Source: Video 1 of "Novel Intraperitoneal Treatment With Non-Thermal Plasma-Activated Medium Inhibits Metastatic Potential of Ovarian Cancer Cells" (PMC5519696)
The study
The authors expose serum-free RPMI-1640 culture medium to non-thermal argon plasma to make plasma-activated medium (PAM), dilute it, and test what it does to the human ovarian cancer cell line ES2 in culture and in mice.

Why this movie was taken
It belongs to a set of six videos from a real-time imaging system (IncuCyte) used to follow migration and invasion of ES2 cells with or without PAM. Videos 1-3 are probably the migration (scratch-wound) set and 4-6 the invasion set. The caption says only "Video 1"; by file order it may be the untreated control, but the treatment is not confirmed. A single panel shows a cell layer with a horizontal cell-free wound. The image appears to be label-free transmitted light. The blue overlay is not explained; it is probably the software's mask of the initial wound area, not a fluorescent marker. Printed clock 0:00 to 12:00 (h:min), 14 frames, probably about 1 h apart. Field 1.18 x 1.18 mm; scale bar 200 µm.

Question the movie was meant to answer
How do ES2 cells at the wound edges behave over time under this condition, for comparison with the other conditions?

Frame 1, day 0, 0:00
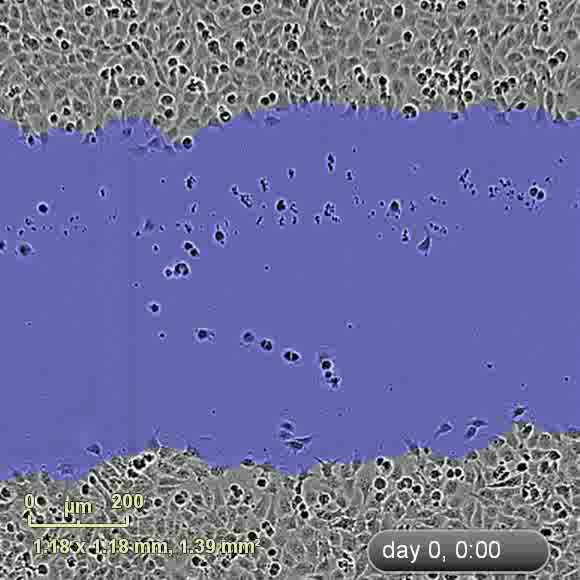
ES2 cells, a human ovarian cancer line, form two dense sheets facing each other across a strip from which their neighbours have been removed. In wounds like this, cells released from crowding on one side typically polarise toward the free surface: Rac- and Arp2/3-driven actin assembly pushes out lamellipodia, integrin adhesions grip the substrate, and myosin pulls the rear along. ES2 cells are generally rather mesenchymal, so the edge may advance as loosely connected individuals more than as a tight epithelial sheet. The experiment asks how well this machinery works under one culture condition, with or without PAM; which one is not confirmed here.

At time zero the wound is open, about 650-750 µm across. Behind both margins the cells are closely packed, polygonal to elongated. The margins are ragged, and a few edge cells already have pointed or spread outlines, showing that they are attached, though a single frame cannot show migration. Within the gap lie fragments, probably scratch debris, along with rounded cells and a few spread ones left behind or resettled. Rounded, high-contrast cells are also scattered over both sheets; they could be dividing, loosely attached or dying, and label-free contrast cannot separate these, so they are not evidence of PAM toxicity.

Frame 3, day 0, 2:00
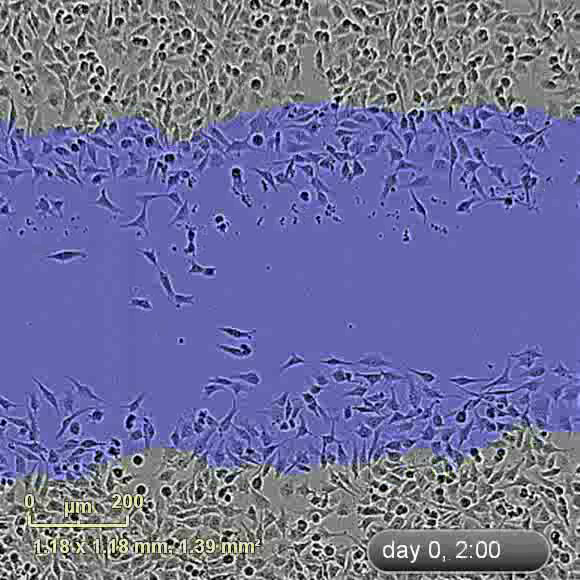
The ES2 cells at both margins have begun to migrate, and they do so as loosely connected individuals, as suspected earlier. Spindle-shaped and multipolar cells with long protrusions and open spaces between them now lie roughly 130-180 µm beyond each original margin. The advance is already clear at 1 h, and the open strip has narrowed to about 400 µm. Fragments in the gap stay largely in place, so this is real cell movement over the substrate.

Two hours is too short for division to supply so many cells; they must come mainly from the sheets, where cells look more separated and small bare patches have opened. Weak cell-cell adhesion probably lets them peel away, with actin-driven protrusion and rear contraction carrying them. Many front cells lie along the margin rather than pointing across it, so spreading into free space may matter more than strict steering.

Several stranded round cells have been replaced by elongated ones, suggesting they were viable and respread. Motility is vigorous here, but without a comparison it cannot identify the treatment.

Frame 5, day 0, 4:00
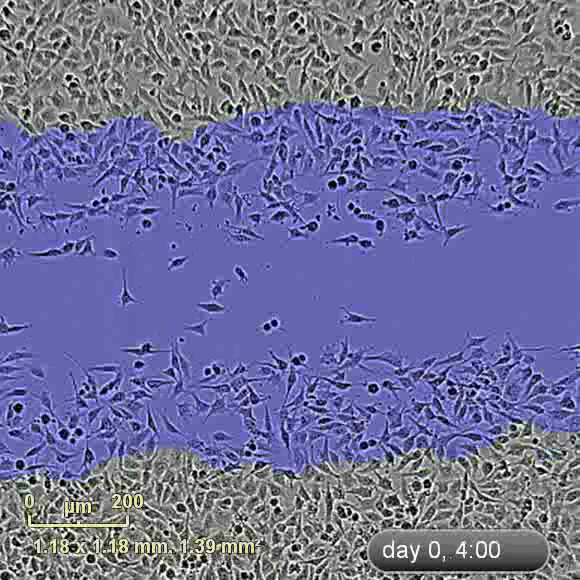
The ES2 cells are still closing the wound, but the fronts now gain ground more slowly while the space behind them fills in. The main fronts lie roughly 200-250 µm beyond the original margins, leaving about 240 µm open apart from scattered single cells. Each side gained roughly 60-100 µm in these two hours, against about 140 µm in the first two; the lower front slowed more than the upper. Probably crowding drove a fast initial release, and cells at the sparse front now wander with little neighbour pressure to keep them on course.

Bare patches in both sheets have largely closed, suggesting that cells there spread or moved into the spaces left by departing neighbours. Many fragments near the upper front have disappeared as cells passed over; they may have been engulfed, swept up or detached.

In the gap, two touching round cells now sit where a multipolar cell lay at 3:00, suggesting a division, although hourly sampling cannot prove it. Similar pairs elsewhere hint at proliferation, but migration still supplies most cells.

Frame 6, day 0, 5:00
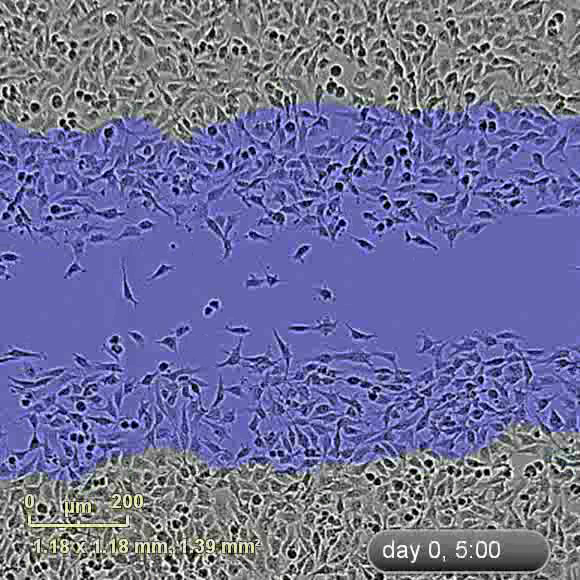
The ES2 cells are now mostly filling in behind the fronts, while scouts break away into what remains of the gap. The dense fronts gained only about 10-30 µm per side this hour and roughly 200 µm stays sparsely occupied, but the bands behind them have packed more closely. More single cells now stand in the open strip near its middle, probably including some shed from the fronts. At the lower front, several elongated cells still lie along the margin, so much of their motility probably does not go into closure.

The single cells differ: one long spindle has hardly shifted while others have changed place and shape. The suspected division is somewhat supported: its round pair is gone, with elongated cells on either side that could be respread daughters. A new touching round pair sits where a spindle cell lay at 4:00, probably another division. Such events add cells locally, but hourly sampling cannot assign identities, and migration probably remains the main supply.

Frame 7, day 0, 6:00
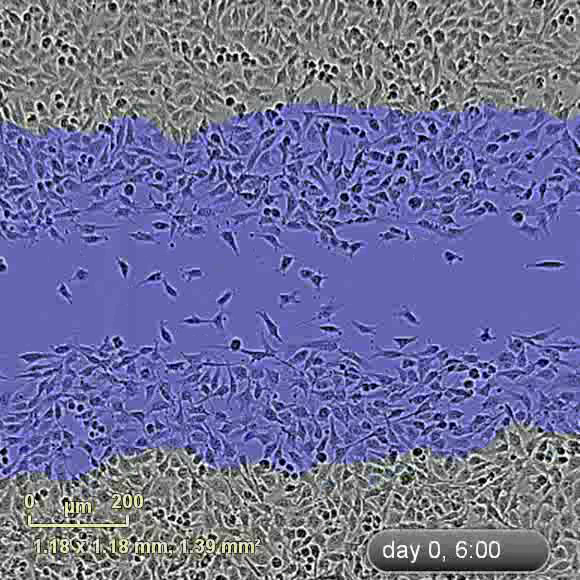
The ES2 cells are now closing the wound mainly by dispersal: individuals keep leaving both fronts while the dense fronts themselves barely move. About 200 µm still separates those fronts, but more single cells occupy it, including the half that was nearly empty an hour ago. Some lie 30-60 µm from the nearest front, within an hour's reach at the speeds seen earlier; one isolated spindle may instead have crawled in from beside the field. At the upper front, several cells project in a short chain, so contact between neighbours is loose rather than absent.

The scouts point in many directions, suggesting persistent but poorly steered crawling. The long spindle noted earlier has apparently become a short, compact cell, as expected if myosin contraction retracted its trailing process. The second round pair is gone, with spread cells nearby, which supports division and respreading. Large round cells near both fronts may be entering mitosis, though detachment remains possible. Small bare patches near the old margins suggest cells there are still rearranging.

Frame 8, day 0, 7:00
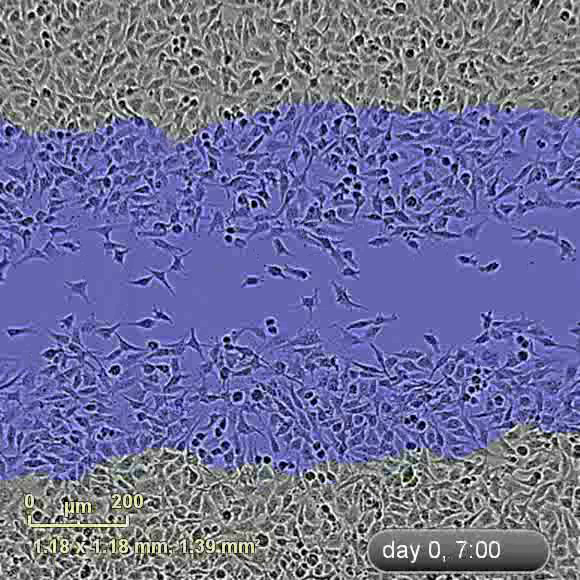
The lower ES2 front now advances by catching up with its scouts. Many single cells that stood just ahead of it at 6:00 are replaced by a more continuous, loosely connected fringe. The remaining strip is roughly 130-200 µm wide, and its centre holds fewer isolated cells. Dispersal therefore seems to have prepared this advance: scouts take up positions in the gap, then followers fill in behind them, although hourly frames cannot exclude scouts turning back.

At the upper front, the short chain has reached some 40-50 µm farther into the gap, its cells still touching. Weak contacts, or following along a neighbour's path, may help keep them on course where lone scouts wander.

A spindle cell near the lower front has given way to a touching round pair, another probable division. Of the large round cells suspected of entering mitosis, one at the upper front is no longer seen, while another remains round, so its state is unresolved. Bare patches near the old margins have largely filled, consistent with cells behind continuing to spread and move forward.

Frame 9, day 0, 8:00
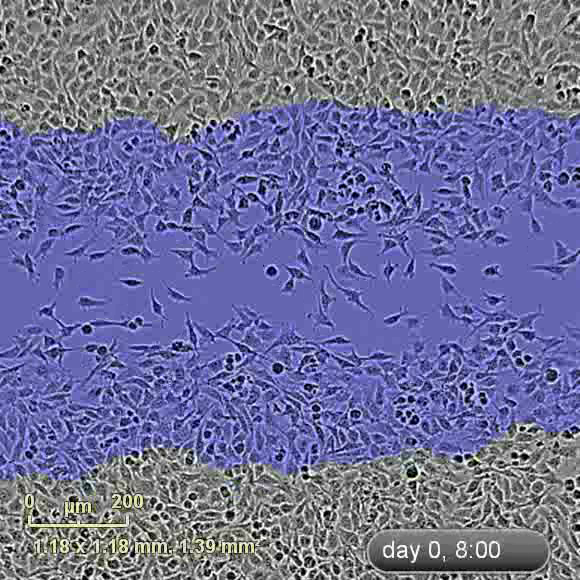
The ES2 cells have returned to individual dispersal, now mostly from the upper front. The touching chain there has given way to separate bent and multipolar cells, and other singles fill the nearly empty stretch beside it. My idea that contact keeps cells on course is therefore weakened: these contacts seem transient. The denser fronts still lie roughly 130-190 µm apart, so scouts again take up the space first, while the lower fringe gains mainly in places.

One scout in the middle of the gap has stretched into a long shape with a thin process, probably because its rear stayed adhered while the front crawled on. Where two elongated cells nearly touched, a single smooth round cell now stands, probably one entering mitosis. The round pair near the lower front is gone, with spread cells nearby, consistent with division.

Clusters of small round bodies have become more conspicuous within both advancing bands. Divisions, loosely attached cells or dying cells could explain them, so they do not reveal the treatment.

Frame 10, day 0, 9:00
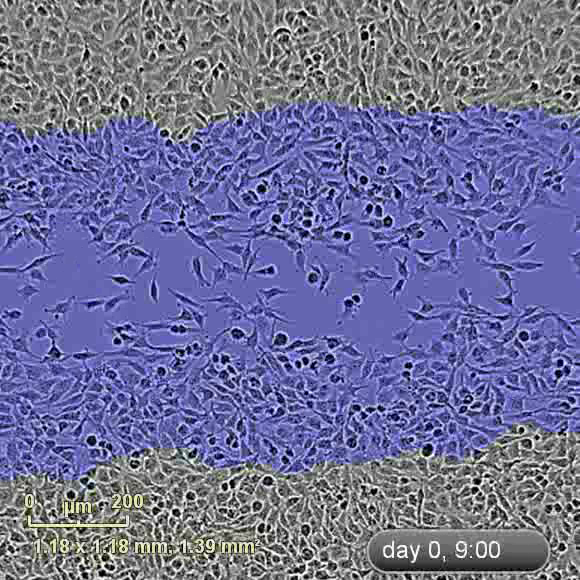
The two ES2 populations are now making loose contact across the wound, with scouts rather than the dense fronts providing the links. On one side of the field, elongated cells nearly touch end to end from the upper band to the lower fringe; near the centre, scattered multipolar cells almost span the gap. Elsewhere up to about 200 µm stays sparsely occupied, so closure is patchy, as expected when each cell steers itself.

A touching round pair now stands where the long, stretched scout lay, probably a division inside the gap; small bodies beside it leave blebbing or death possible. My suspected mitotic cell has given way to one compact cell with a tapered process, not a clear pair, so simple respreading is equally plausible.

The bands behind are more evenly packed. Several clusters of round bodies have broken up or shifted, which suggests transient rounding or loose attachment more than fixed debris, though death is not excluded.

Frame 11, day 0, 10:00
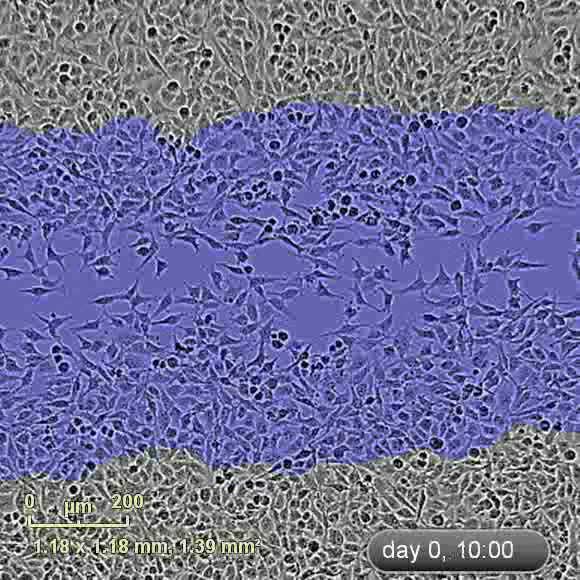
The ES2 cells are turning the loose contacts of the last hour into bridges. Spread and multipolar cells now link the two populations through the middle and on one flank, so the open strip is breaking into bare islands, the central ones roughly 80-130 µm across. Most of these bridging cells have several processes, as expected when protrusion is not strongly polarised; touching neighbours from the other side may also be making them stop and turn (contact inhibition), though hourly frames cannot show this.

The upper band has paid locally: a bare patch about 50 µm wide opened behind its front, probably because cells left faster than followers replaced them.

The round pair in the gap has given way to spread cells nearby, which favours division, but a small, granular body remains there, so death of one cell is possible. Near the lower front, a large round cell has become three round bodies, probably a division with a bleb or neighbour; abnormal mitosis or death remains possible.

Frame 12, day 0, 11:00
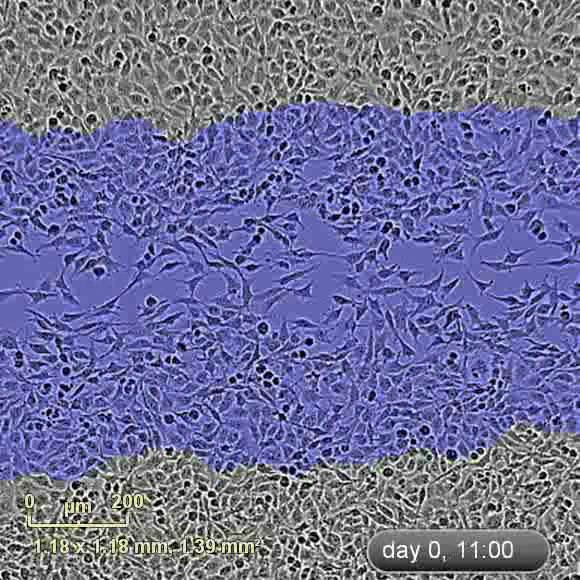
The ES2 cells are remodelling their bridges more than simply thickening them. Many multipolar cells in the gap have been replaced by elongated ones, some nearly end to end, including a diagonal line on one flank and a curved one near the centre. Cells under tension between distant adhesions, or following a neighbour, could take these shapes. Many lie along the wound, yet just off centre the lower front sends elongated cells across it and has filled part of a bare island. Here, steering toward free space looks better than earlier frames suggested.

Filling remains uneven. Cells have covered the place behind the upper front that was bare an hour ago, but a similar patch, 45-60 µm across, now lies about 45 µm farther back, as expected if cells moved forward into the hole and left a new one behind them. Another, about 60 µm wide, has opened at that front where cells dispersed. Contact has therefore not halted motility.

A spindle cell on the other flank has given way to a touching round pair, probably a division. The three-body group is gone, but a large round cell stands nearby, so its fate is unresolved.

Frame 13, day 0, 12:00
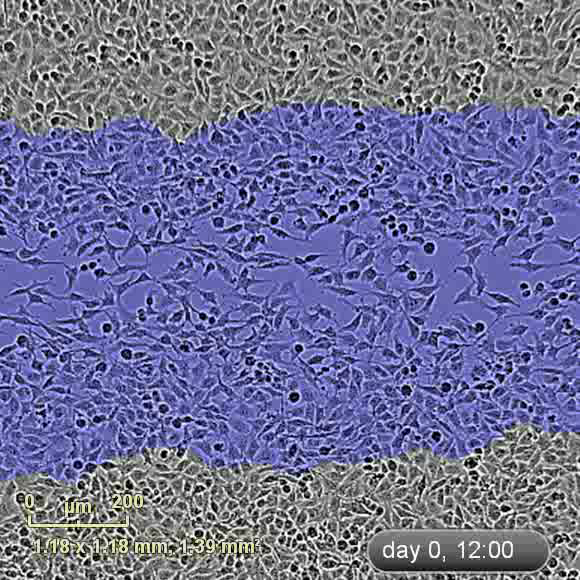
The ES2 cells have nearly occupied the wound without sealing it. Near the centre, spread and multipolar cells from the lower band have filled most of the bare islands, leaving pockets about 50 µm across, and the two populations now mingle there. The diagonal and curved lines of elongated cells seen an hour ago are gone, so those bridges were passing arrangements of moving cells, not lasting junctions. On one flank a new chain of multipolar cells spans the gap between islands still roughly 60-110 µm across. The bare patch behind the upper front has filled, so followers there have caught up.

On that same flank, where spread and elongated cells formed the lower front an hour ago, several round cells now stand, including two touching pairs. Divisions are likely, and because these cells were spread at 11:00 the rounding is new; detachment or death remains possible. Two more large round cells in the gap may be in mitosis. The earlier touching pair has given way to a single round cell with spread cells nearby, and a round cell on the opposite flank seems replaced by three smaller bodies, so both remain unproven.

Over 12 h, rapid release, then scouting and infilling, nearly closed the wound, mainly by migration. Such vigour would suit an untreated control but cannot confirm it.

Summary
ES2 cells close the wound as loosely connected individuals rather than as a tight epithelial sheet, which fits a line reported to lack E-cadherin, express N-cadherin and migrate strongly (PMC4856367). At 0:00 two crowded sheets faced a gap of about 620-750 µm. By 2:00 cells had spread roughly 130-180 µm beyond each margin, narrowing it to about 400 µm; release from crowding, actin-driven protrusion and rear contraction probably drove this burst. By 4:00 the fronts were slowing, with about 240 µm left sparsely occupied, and about 200 µm at 5:00 and 6:00. From 5:00 to 8:00 closure proceeded by scouting and infilling: single cells left the fronts, wandered in many directions, and followers filled in behind them. Loose contacts across the gap appeared at 9:00 and became bridges at 10:00, but these were rearranged by 12:00, so they were not lasting junctions. At 12:00 cells covered about 95% of the original wound, with bare islands of roughly 50-110 µm left. Round pairs suggest some divisions, including a group at the lower front at 12:00, but migration probably supplied most cells.

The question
The movie answers the question partly. Under this condition, ES2 cells at the wound edges migrate quickly and individually, slow after about 2-4 h, and nearly close the wound by 12:00 without sealing it. The 0:00 and 2:00 frames show the burst, 4:00 to 8:00 the slower scouting and infilling, and 9:00 to 12:00 the patchy meeting of the two populations. Alone, it cannot show whether PAM changes this behaviour. The two sister movies, Videos 2 and 3, also run to 12:00 and close much less: cells cover about 63% and 52% of their wounds at the end, and a clear cell-poor strip remains between the fronts. That order fits Video 1 as the untreated control and the others as PAM, and PAM slows migration in other cancer cells, although a short treatment increased it (PMC10377075). The treatments are still unconfirmed, the Video 2 wound starts somewhat wider, the Video 3 sheets start sparser and rounder, and one field per condition says nothing about variation between wells.

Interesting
First, the advance has two phases, a burst and then slow, scout-led filling: covered wound area rose by about 15% of the wound per hour for two hours, then by about 3-6% per hour from 4:00 to 11:00. Several other cell lines also decelerate for hours after scratching before settling to a steady rate (PMC7991799). Pressure from crowding may drive the burst, and the near absence of a burst in the sparser sheets of Video 3 fits this, but treatment could explain that too, as could scratch-released signals. I am confident of the slowing, not of its cause. Varying starting density, comparing scratches with removable barriers, and tracking every few minutes would test this.

Second, many front cells lie along the wound rather than across it, most strongly at the lower front from 2:00 to 5:00 and more weakly later, whereas cells in the upper sheet lean across it from the start. Steering may be weak, or neighbours and substrate grooves left by scratching may align them; in Video 2 some stretched cells lie in a line along the scratch direction, which favours grooves there. I am moderately sure of the pattern. Barrier wounds and measurements of Golgi orientation and cell tracks would separate these.

Third, the sheets still look densely packed at 12:00 despite exporting cells; bare patches in them peaked at 2:00 and had almost gone by 4:00. Division, inward movement from outside the field, or neighbours spreading into the spaces could explain this. My confidence is low, because cover was measured and cells were not counted. Nuclear labelling with a division blocker, over a wider field, would test it.

